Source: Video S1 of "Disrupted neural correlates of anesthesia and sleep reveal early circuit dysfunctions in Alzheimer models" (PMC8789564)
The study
The authors record hippocampal CA1 activity in wild-type mice and mouse models of familial Alzheimer's disease, across different brain states.

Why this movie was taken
It is an example recording from a wild-type mouse, about 4-5 months old, awake and freely exploring a familiar open field. Excitatory CA1 neurons express the calcium sensor GCaMP6f (brighter when calcium rises, a proxy for spiking), imaged at 10 Hz with a head-mounted one-photon miniature microscope. Upper left: raw microendoscope image. Upper right: cell bodies and their calcium signals extracted, denoised and scaled by the CNMF-E algorithm, shown in red (brighter means more signal). Bottom: raster of detected calcium events, one row per cell (axis 0-500), time in minutes; the white arrow marks the frame shown. The time axis scrolls from 0 to about 1 min. No scale bar.

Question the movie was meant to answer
What does calcium activity across the CA1 population look like, cell by cell and over time, in an awake exploring mouse?

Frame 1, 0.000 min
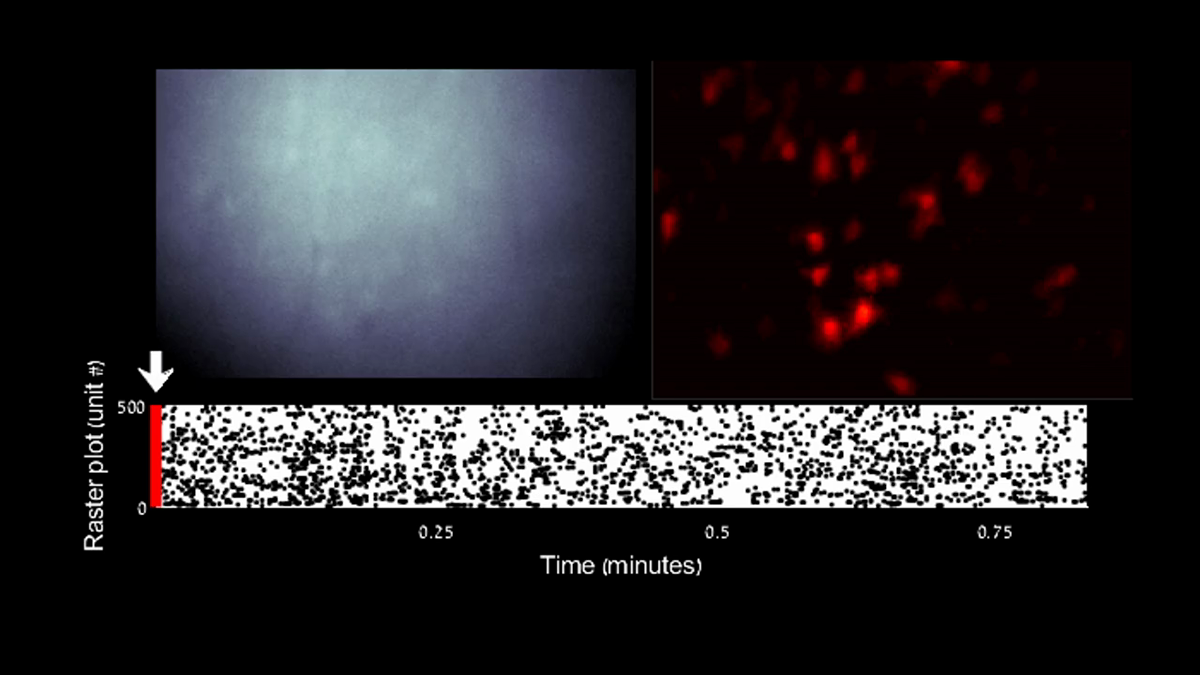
The pyramidal neurons of hippocampal CA1 are coding sparsely here: about two to three dozen cell bodies carry a clear calcium signal, out of a raster whose axis runs to 500 units, and the rest are near baseline. From other work, these excitatory cells receive input from CA3 and entorhinal cortex, while local inhibitory interneurons limit how many fire together. In an exploring rodent many act as place cells, bursting in one part of the arena, so membership of the active group should change as the mouse moves. This movie does not show the mouse's position, so place coding cannot be tested directly.

A spike burst opens voltage-gated calcium channels, and GCaMP6f brightens within tens to hundreds of milliseconds, then fades more slowly. The lit cells therefore report firing over roughly the last half-second or so, and the dim ones are probably in decay. The raw image is mostly diffuse glow from out-of-focus cells and neuropil with only a few faint spots, which is why most single somata emerge only after CNMF-E extraction.

Active cells are scattered among silent ones, with one loose group of bright neighbours that may be chance. The raster shows events spread across nearly all rows, denser at some moments, but without population-wide synchrony. The recording asks how this activity is shared out between cells and over time.

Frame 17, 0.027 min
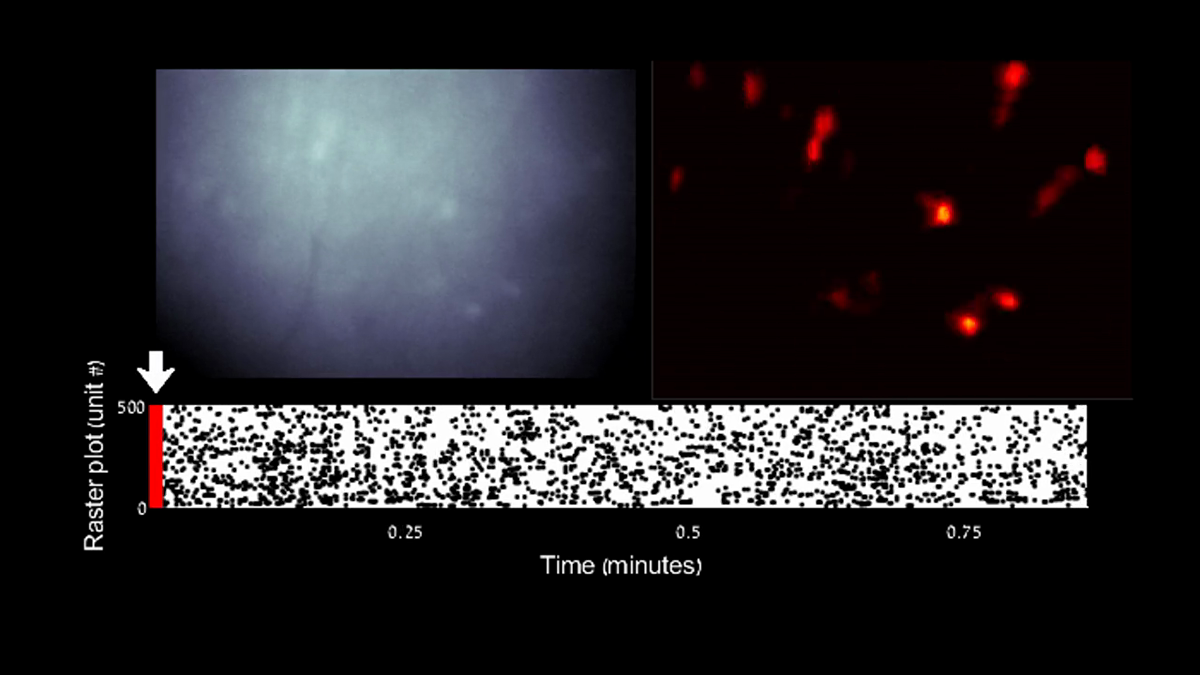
The active CA1 ensemble has largely turned over in about 1.6 s: most of the pyramidal cells first seen active have faded, including the loose bright group, and about a dozen, mostly different ones, now carry signal. The gradual fading fits cells that stopped bursting, with calcium being pumped out and GCaMP6f releasing it. Meanwhile cells lit up one after another: a central cell peaked near 0.8 s, an upper cell about 0.4 s later, then a lower one well away from both, still bright now and joined by a neighbour.

The central cell had dimmed before a signal rose slightly offset from it, probably an adjacent cell rather than a second burst. Such staggered onsets argue against a synchronous population burst. Place-related drive during movement, shaped by inhibition, could produce them, but position is not shown.

The strongest transients stand out as single somata in the raw image too.

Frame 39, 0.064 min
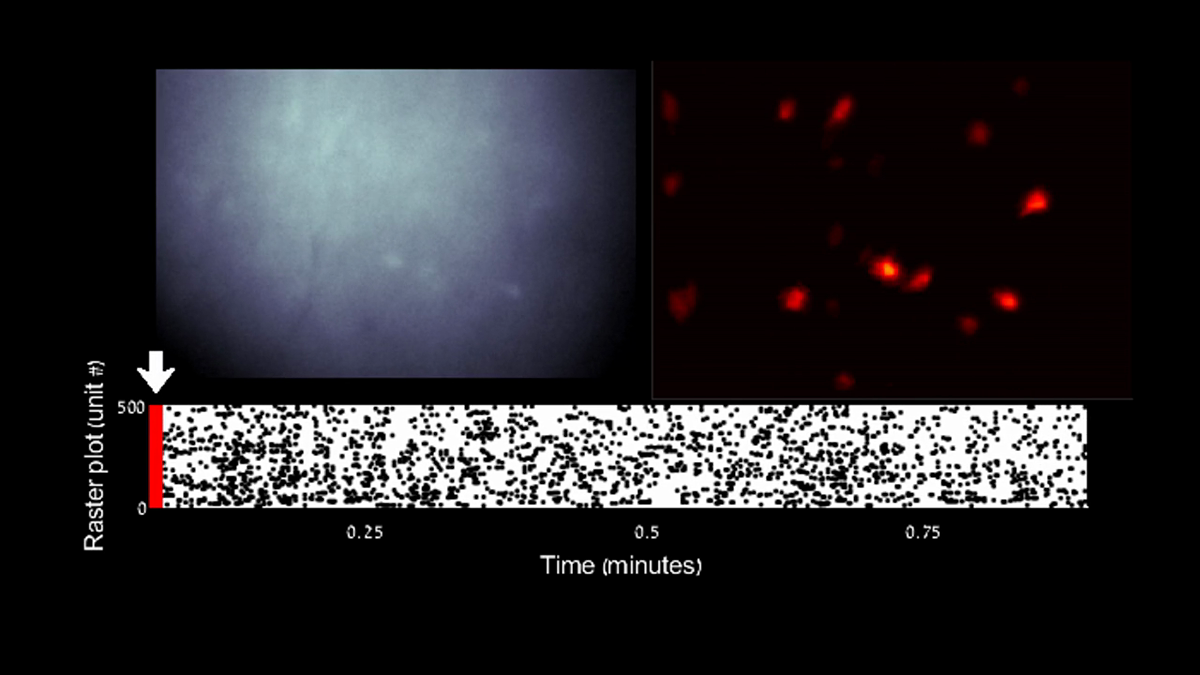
The active CA1 ensemble keeps turning over during these 2.2 s, but some pyramidal cells return to it, so repeated bursting in single cells is now visible. One cell in the lower part of the field peaks at 0.030–0.033 min, again at 0.048 and a third time at 0.062, dimming in between, and is already fading at 0.064. Its signal returns to the same spot in the raw image too, which favours one cell firing successive bursts, although an overlapping neighbour is possible. Sustained place-related drive could produce this; the spacing of 0.8–0.9 s is too slow for single theta cycles, which this imaging cannot resolve.

Other cells fire more briefly, including one at the field's edge that peaks at 0.033–0.037 min and then fades. Near 0.045 min a local group of neighbours lights up together around one strong cell, then fades. Shared input, chance or signal mixing could explain it. Activity sags at 0.057–0.060 min and recovers in scattered cells, so inhibition and input probably keep the total low but fluctuating.

Once a burst ends, a cell's extracted signal falls to about a third within 0.35 s, partly because CNMF-E fits each cell with a fixed calcium decay (PMC5871355), so a cell lit for longer has probably spiked again.

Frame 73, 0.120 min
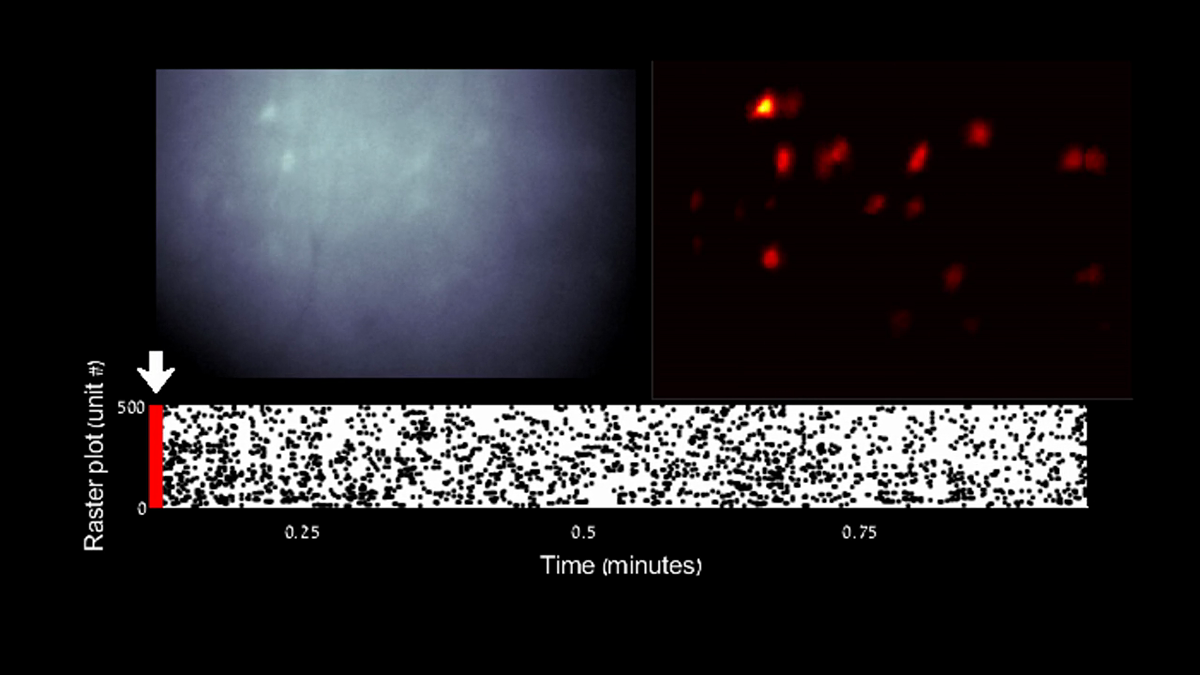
Population activity in CA1 sags and recovers again as one small set of pyramidal cells replaces another, with different cells active for different lengths of time. The strong cells of 0.064 min are dim or silent within about 0.6 s, so the repeatedly bursting cell's latest burst has ended. A cell toward one side then carries the strongest transient at 0.072–0.082 min and has nearly faded by 0.092, when only weak, scattered signals remain.

As activity returns, one cell is active on and off from 0.102 to 0.120 min. It re-brightens near 0.109 and 0.112, falls to about a quarter of its peak by 0.119 and jumps again at 0.120, so several short bursts, rather than one slow decay, keep it lit for over a second. A place-field crossing could do this, though position is unknown. Around it the others keep changing, ending with over a dozen active cells, two of them clear in the raw image. The strongest now lie far from the earlier ones, so activity has no fixed hot spot.

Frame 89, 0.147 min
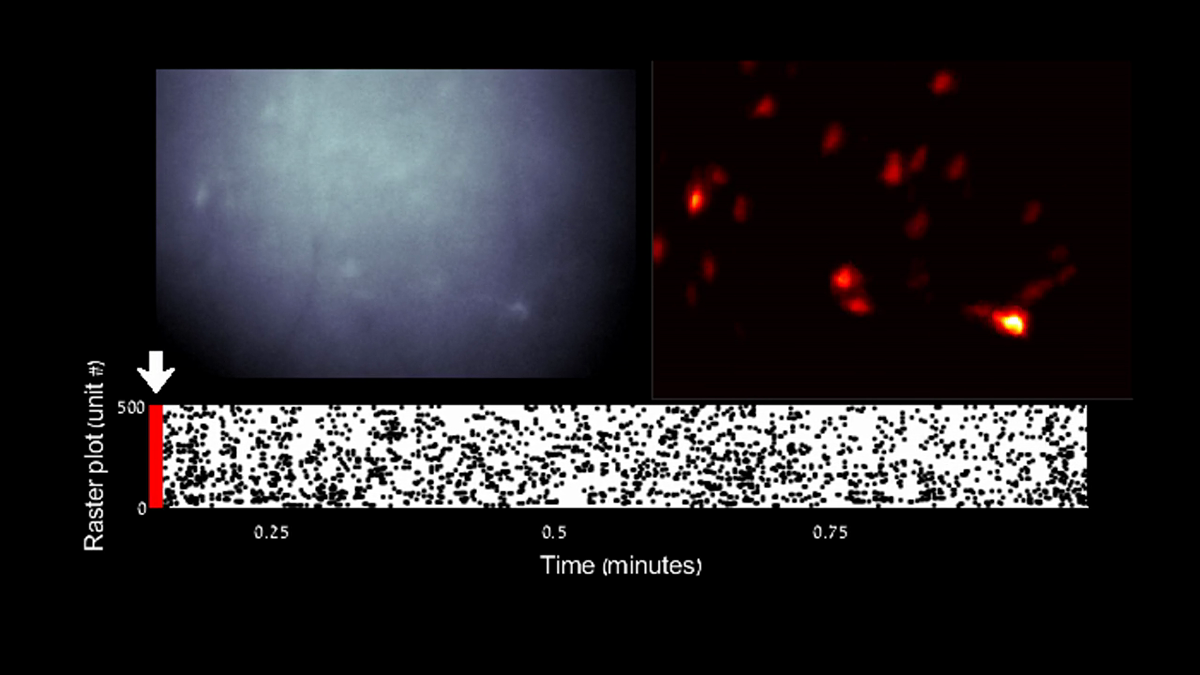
CA1 activity is sustained here by the same pyramidal cells bursting again as well as by recruitment of new ones, so turnover is uneven. The strong cell of 0.120 min stays lit, dips at 0.134, re-brightens at 0.139 and is fading by 0.147. A cell near the edge on the same side does much the same, peaking near 0.129 and again, much more strongly, at 0.142, and both recur in the raw image. Renewed calcium entry before GCaMP6f has fully decayed, probably from further spike bursts, would explain this. Between those two peaks a neighbour farther from the edge carries one of the strongest transients so far, at 0.132–0.134, and is much weaker by 0.139.

Several well-separated cells are strong at 0.139 min, including an elongated one that has glowed moderately since 0.120 and a neighbour that appeared at 0.134. Their overlap suggests shared drive or chance, still far short of population synchrony.

By 0.147 those cells have dimmed, and a cell nearly silent at 0.142 carries the strongest transient, while a central pair rises. The newcomer's fast onset fits a burst; part of its tapered extension was faintly lit before the soma brightened, so overlapping neighbours are likelier than a dendrite.

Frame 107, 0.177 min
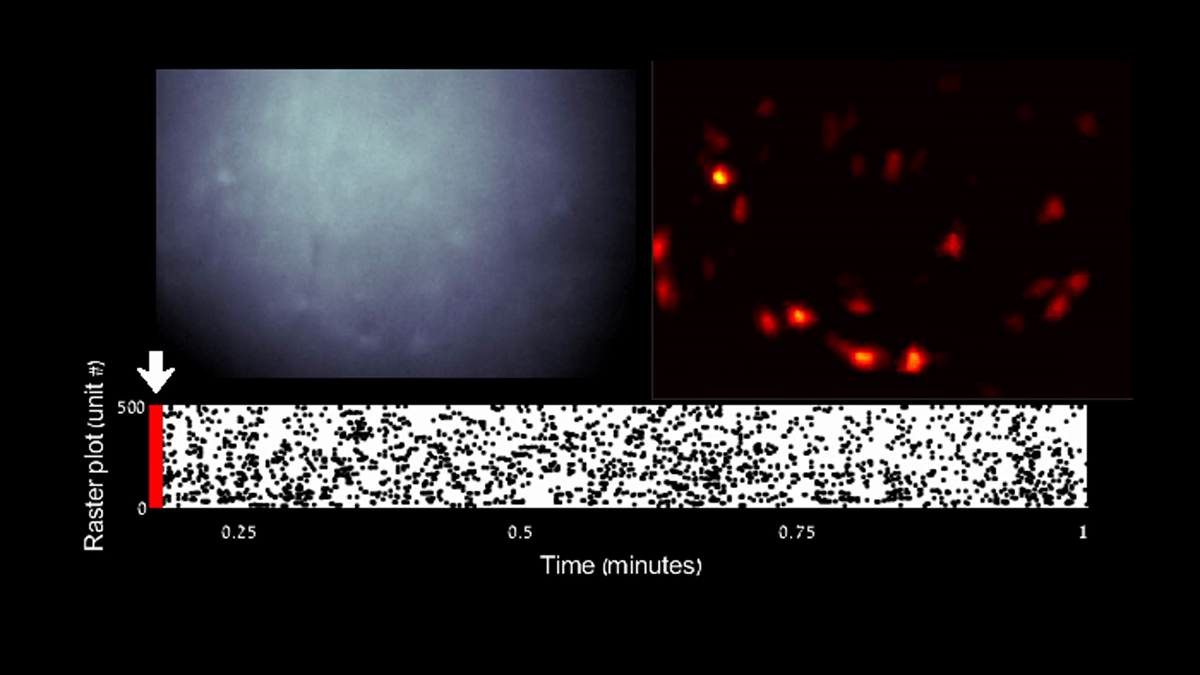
CA1 activity passes from cell to cell again, this time with a clear trough and rebound. The cell that dominated at 0.147 min fades to a faint remnant within about 0.6 s. A distant pyramidal cell then fires the strongest transient at 0.157, unmistakable in the raw image, and decays over roughly a second. Strong signals in a mid-field cell at 0.161 and a side-edge cell at 0.161–0.164 follow, along with weaker ones, and by 0.172 most of the field is dim.

Within the next 0.3 s, a loose row of neighbours low in the field brightens, together with a cell far from them, while one member of the central pair regains some signal. Near-simultaneous onsets suggest brief shared excitation or release from inhibition, but chance is possible, and several frames earlier the active cells were widely spaced. Most of the population stays quiet, so this is still not population synchrony.

Part of the extension seen beside the 0.147 leader lights up again while that soma is nearly silent, which further favours overlapping neighbours.

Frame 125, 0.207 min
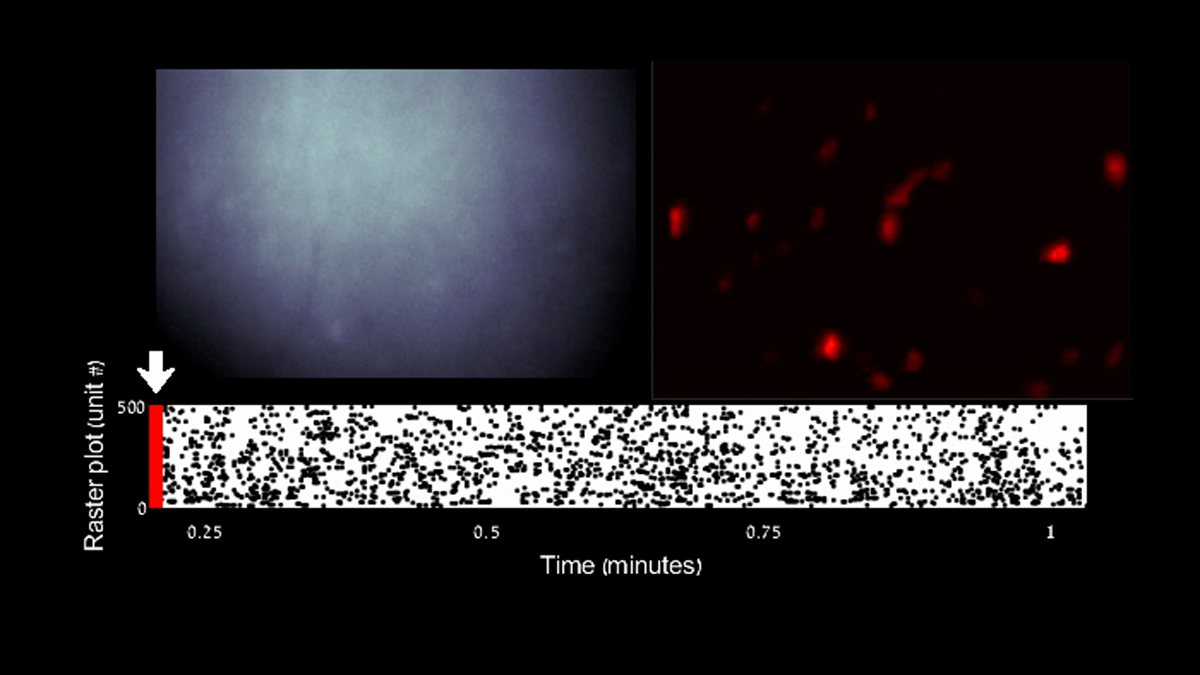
CA1 moves from a busy spell into another lull, and the lull appears mainly because few new bursts replace those ending. From 0.177 to 0.197 min the lead passes quickly between cells: one in the low row peaks at 0.182, a close pair of upper cells at 0.184, a mid-field cell holds up through 0.187–0.192 with renewed bursts, another upper cell peaks at 0.189–0.191, and a central cell fires alone at 0.197. The strongest also show as somata in the raw image. This is one of the broadest spells so far, with over twenty cells lit at once.

By 0.202 nearly all have dimmed together, as expected when GCaMP6f signals decay without renewed calcium entry. Reduced excitation or stronger inhibition could cause this. One distant cell peaks at 0.199, decays and jumps again at 0.207, suggesting a second burst. A low-lying cell bursts strongly at 0.204 and is already fading at 0.207, when a few other cells have begun new transients.

The low row now looks less like a unit than the last note suggested: two members fade while one peaks, and another re-brightens several times by itself, last at 0.197. Any shared input was probably brief.

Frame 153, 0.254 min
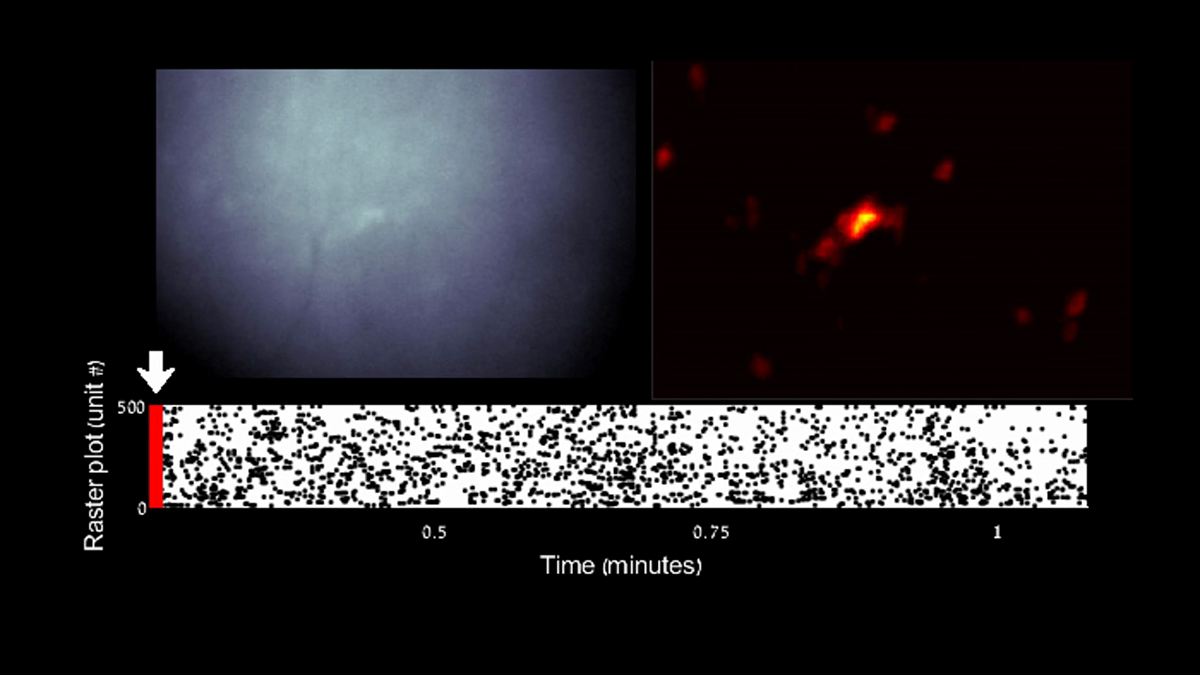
CA1 recovers from the lull by recruiting new pyramidal cells and then re-engaging some of the same ones. By 0.216 min a central cell and a neighbour below it burst strongly, while two cells farther up fire too. By 0.222 roughly twenty cells carry signal and an upper cell takes the lead. Almost all fade by 0.231, so this broad recruitment is brief and probably ends as excitation drops or inhibition catches up.

The central cell and its lower neighbour brighten together again, both peaking at 0.237, about 1.4 s after their first bursts, and one of the upper cells follows at 0.246. This repeated pairing makes shared input more plausible than a single coincidence would, though two episodes prove little. The leading upper cell dips at 0.232 and peaks again at 0.241, so it has spiked anew.

By 0.254 these cells have dimmed, and a central cluster that was faint 0.5 s earlier dominates. Its elongated signal, also clear in the raw image, probably comes from several overlapping neighbours, but spillover from one strong cell is possible.

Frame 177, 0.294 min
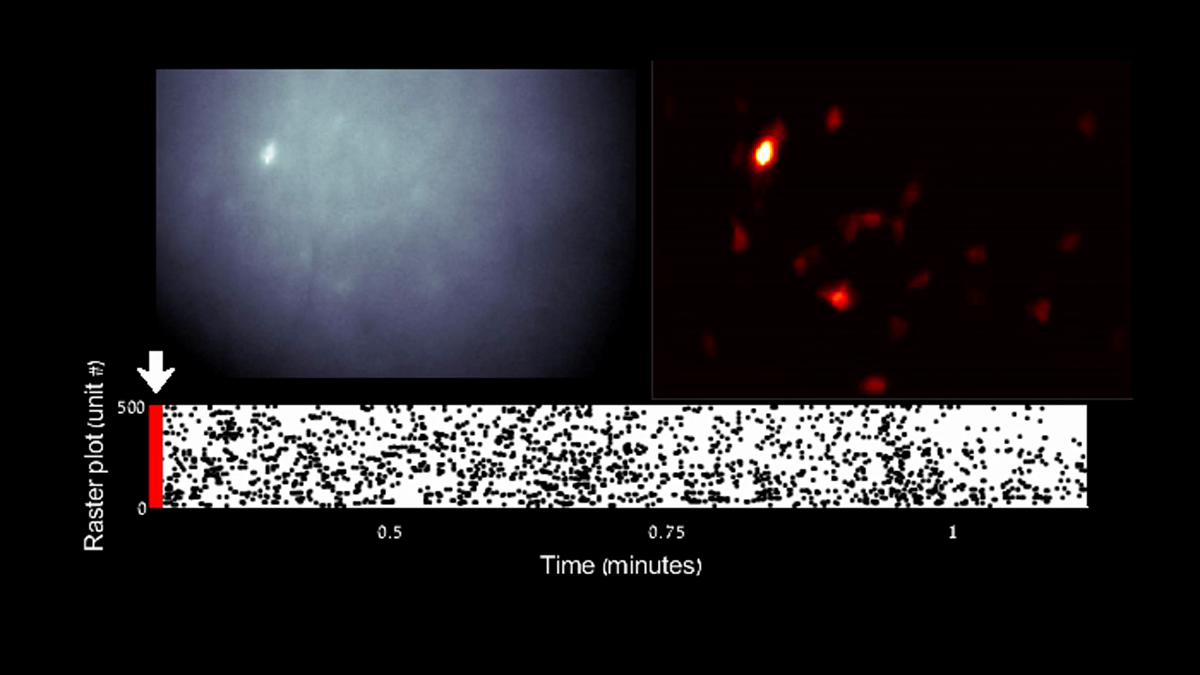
CA1 activity passes through another lull and rebound, and a pyramidal cell silent for about 7 s returns with full strength. The central cluster fades within about 0.8 s as a cell at the field's edge briefly peaks at 0.261 min. By 0.268 around twenty cells carry signal, led by one below the old cluster. That cell stays near maximal through 0.278, which suggests continued spiking, dips at 0.281, brightens again at 0.283 with an adjacent cell, and is nearly gone by 0.294.

Few other cells are lit at 0.281–0.288, consistent with reduced excitation or stronger inhibition. Within the next 0.4 s, an upper cell that had been dark produces a very strong transient, obvious in the raw image. It sits where the leader of 0.157 min was, so it is probably the same cell bursting again after about 8 s, as re-entry into a place field or renewed input could cause. A lower cell and over a dozen scattered weaker ones are active with it.

Parts of the central cluster fade unevenly, and separate weak signals appear there at 0.294, strengthening the overlapping-neighbours reading.

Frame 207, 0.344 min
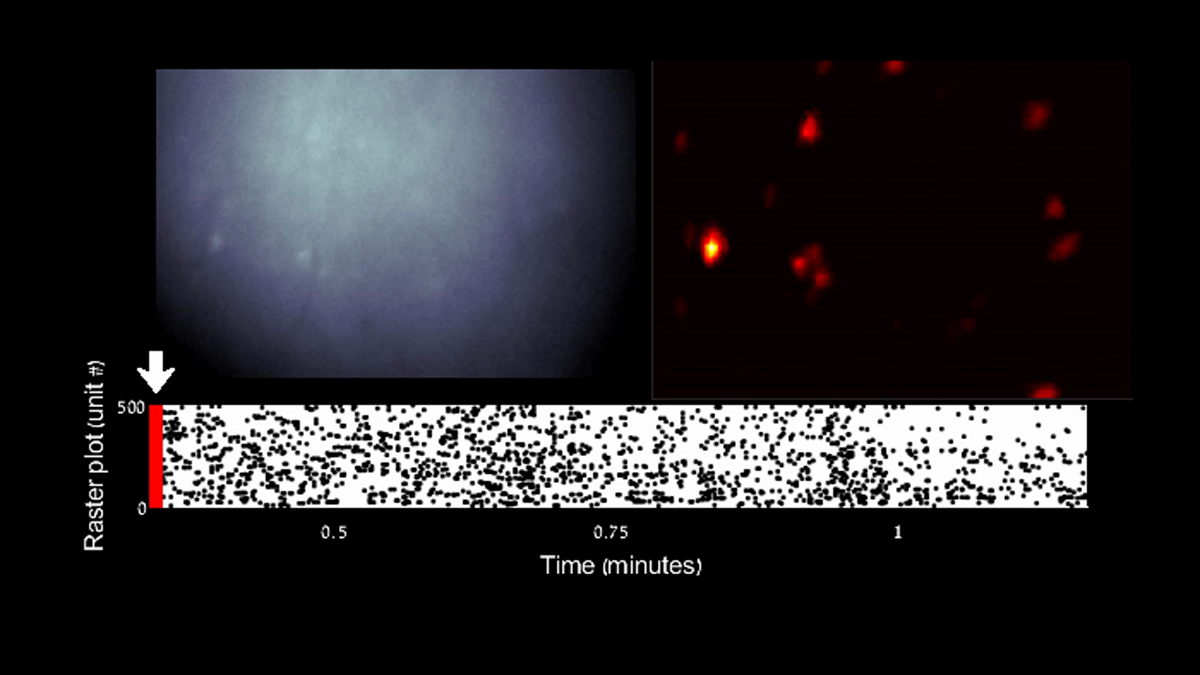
CA1 keeps passing activity between small ensembles, while single pyramidal cells differ in how often they burst. The very strong upper cell of 0.294 min drops to a third within 0.5 s, as expected if its burst was short and little new calcium entered. Two lower cells peak together at 0.308. By 0.311 a mid-field cell leads, with several scattered cells lit; it falls by more than half, bursts again at 0.319 and is much dimmer by 0.328. Another cell above it peaks at 0.306 and 0.316 and flickers up again at 0.326, so repeated spiking keeps it lit for over a second. Both are visible in the raw image.

A lower cell peaks at 0.299, nearly fades, then peaks again at 0.329, consistent with a second burst about 1.8 s later. By 0.336 only about ten cells carry signal, mostly weak.

An edge cell active at 0.336 fades as its immediate neighbour becomes strongest at 0.344. A lower cell likewise dims as adjacent ones appear. These look like handovers between neighbours, but overlapping independent bursts could explain them, so they do not establish a direct connection.

